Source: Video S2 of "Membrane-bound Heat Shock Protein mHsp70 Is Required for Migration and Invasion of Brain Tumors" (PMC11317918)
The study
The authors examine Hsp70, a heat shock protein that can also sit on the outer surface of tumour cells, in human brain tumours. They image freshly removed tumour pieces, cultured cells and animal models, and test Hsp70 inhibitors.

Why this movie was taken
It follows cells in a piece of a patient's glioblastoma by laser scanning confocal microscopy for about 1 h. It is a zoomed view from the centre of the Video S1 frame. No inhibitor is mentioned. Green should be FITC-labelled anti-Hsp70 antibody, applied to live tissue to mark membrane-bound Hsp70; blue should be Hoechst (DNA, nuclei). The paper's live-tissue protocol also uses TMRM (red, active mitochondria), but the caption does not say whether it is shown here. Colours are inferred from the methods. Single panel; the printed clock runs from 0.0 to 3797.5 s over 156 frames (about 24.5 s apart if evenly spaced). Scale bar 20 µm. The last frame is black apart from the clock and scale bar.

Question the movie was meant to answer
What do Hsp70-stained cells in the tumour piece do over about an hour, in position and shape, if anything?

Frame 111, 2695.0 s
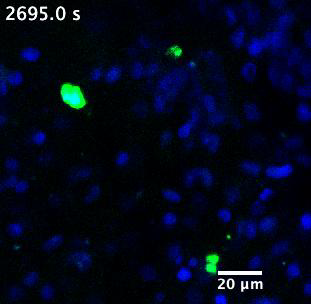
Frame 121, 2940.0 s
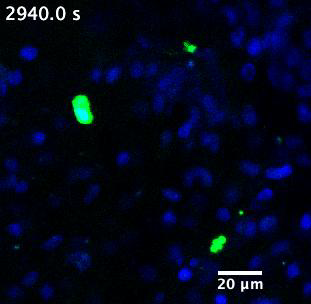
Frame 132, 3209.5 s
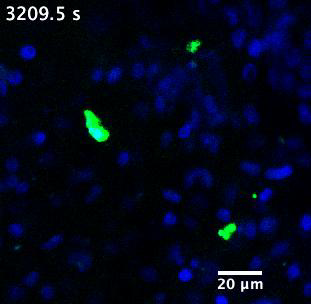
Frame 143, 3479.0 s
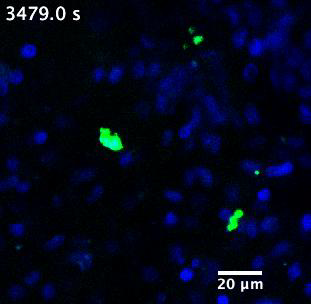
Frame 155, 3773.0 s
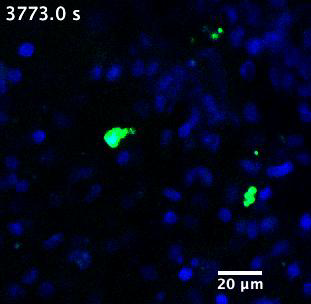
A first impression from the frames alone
The ragged cell retraces its leading speck's path about 10–11 minutes later. The speck came from this cell near 1813 s. Read off the contact sheets, the body reaches the speck's earlier positions one after another, to within roughly 2–3 µm. The speck's sites at about 2817, 2940, 3038 and 3136 s are reached at about 3479, 3577, 3675 and 3773 s, a lag near 640 s each time. The match includes the bend in the route, so this is more than a shared heading. No link is visible across about 20–24 µm. The speck could be the tip of a very long probing process that commits the body to a route. It could also be a shed motile fragment that opens or marks a path, or both could be using the same tissue channel. A fragment acting as pathfinder for its parent cell would be unusual. Positions are estimates by eye.

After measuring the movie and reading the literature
Cell follows its small forward speck through tumour
In a living piece of human glioblastoma, a small bright dot that budded from one crawling cell moved up to 24 micrometres ahead, and the cell body later passed over most of the same places, probably because the dot marks the front of a long, mostly unseen extension of that cell.

The tests that would prove a pathfinding fragment cannot be run on this file: showing that the speck is detached, and removing it to see whether the body still follows. What can be measured is one event in one cell.

A labelled cell in a fresh piece of human glioblastoma sends out a bright dot. Video S1, the same recording, shows it separating from the body's edge at frame 75. It moves up to 24 µm ahead. I tracked both in every frame and corrected for drift of about 0.6 µm. All four of the reader's pairs hold: the body comes within 1.0-2.4 µm of the speck's earlier sites 637-662 s later. All 49 body positions from frame 107 lie within 3.1 µm of the speck's path.

Several results go against the stronger claim. The delay varies from about 230 to 660 s over the route, and the body cuts one corner by 5.3 µm. In the stated window a straight line or a mirrored track fits slightly better than the real one, so the bend there proves nothing; starting at frame 97 the real path wins (1.5 against 3.6 and 7.1 µm). Among tracks of similar heading, 10-17 % fit as well, and speeds are not coupled at the follow delay.

Is following common here? I chose 13 beads ahead of three cells. The body later came near 10, where random directions predict 2.6. Leaving out quick merging, it is 7 against 1.4, so 6 were not followed. Beads were picked by eye, the distance cut was set afterwards, and steady heading alone could explain part of this.

The simplest biology is a long cell feeling its way. Seen: cells string into beads, sometimes with faint necks, and pull together again. Inferred: the speck is the bright front of a thin process, or a vesicle in it, whose link lies outside an optical section of about 1 µm. Against: no thread was measurable. A detached fragment and a shared channel remain possible; both pass the same slot between nuclei. Cell identity is unproven.

The source passages, Figs 1 and 2 and the S6 legend report whole-cell motility only; the S6 picture would not open. The nearest paper opened, PMC7265309, shows dendritic cells probing several channels and following one. PMC12307229 shows motile front fragments after DOCK8 loss. What is left as new is one example in human tumour with an unusually long visible gap.

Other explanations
1. Detached, self-moving fragment ahead of its parent (about 15 %). For: dark gap up to 24 µm, most of 20 min at over 17 µm; median speed 3.0 against 1.9 µm/min. Against: the same cells repeatedly string out and rejoin. Not tested: connection, by membrane dye or ablation.
2. Shared tissue channel or cue with no leading role. Compatible with either link and probably part of the truth: both pass the same slot between two nuclei; 10-17 % of heading-matched rotations fit as well.
3. Antibody-loaded vesicles inside an otherwise unlabelled migrating cell, perhaps myeloid. A variant of the best explanation; no lineage marker or membrane dye, so identity is unknown.
4. Independent particle or second cell (about 10 %). Against: origin at the body edge. For: the origin overlaps a neighbouring nucleus in f71-75. Blue in the speck tracks its green and does not prove DNA.
5. Drift, splice or focus artefact (about 1 %; remaining few per cent unassigned): drift about 0.6 µm, no jump before the black last frame.

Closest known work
NEAREST: PMC7265309 (opened in part): dendritic cells put exploratory protrusions into several channels, withdraw all but one, and the body follows the winner; defective cells split into migrating cytoplasts. Same: probing, failure of some, body following. Differs: mouse dendritic cells in devices and gels. Left as new: only one example in fresh human tumour, with a visible gap of up to 24 µm.
PMC12307229 (opened in part): leading-edge fragments of DOCK8-deficient dendritic cells separate and are often motile and chemotactic. Nearest precedent for rival 1; the passages read do not report a parent retracing the fragment's route.
PMC6503361 (opened in part): human glioma stem cells in mouse brain slices, pseudopod length measured, 20-min frames.
PMC3356577 (abstract opening only): neurons guided by a leading process that the cell body follows.
PMC13204157 (opened in part): antibody-labelled microglia in slices; bears only on identity.

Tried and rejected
Constant lag over the whole route: rejected. Bend as evidence in f107-155: rejected by chord and mirror controls, though it holds from f97. Speed coupling at the follow lag: not found. Thread in the gap: not found in S2 or S1, with limited sensitivity. Drift or splice: rejected. Beads followed only by chance direction: 13-bead test disfavours it, but it was unblinded, with a post hoc cut and no heading-matched control. Cannot be run on this file: ablation, z-stacks, membrane or lineage marker.

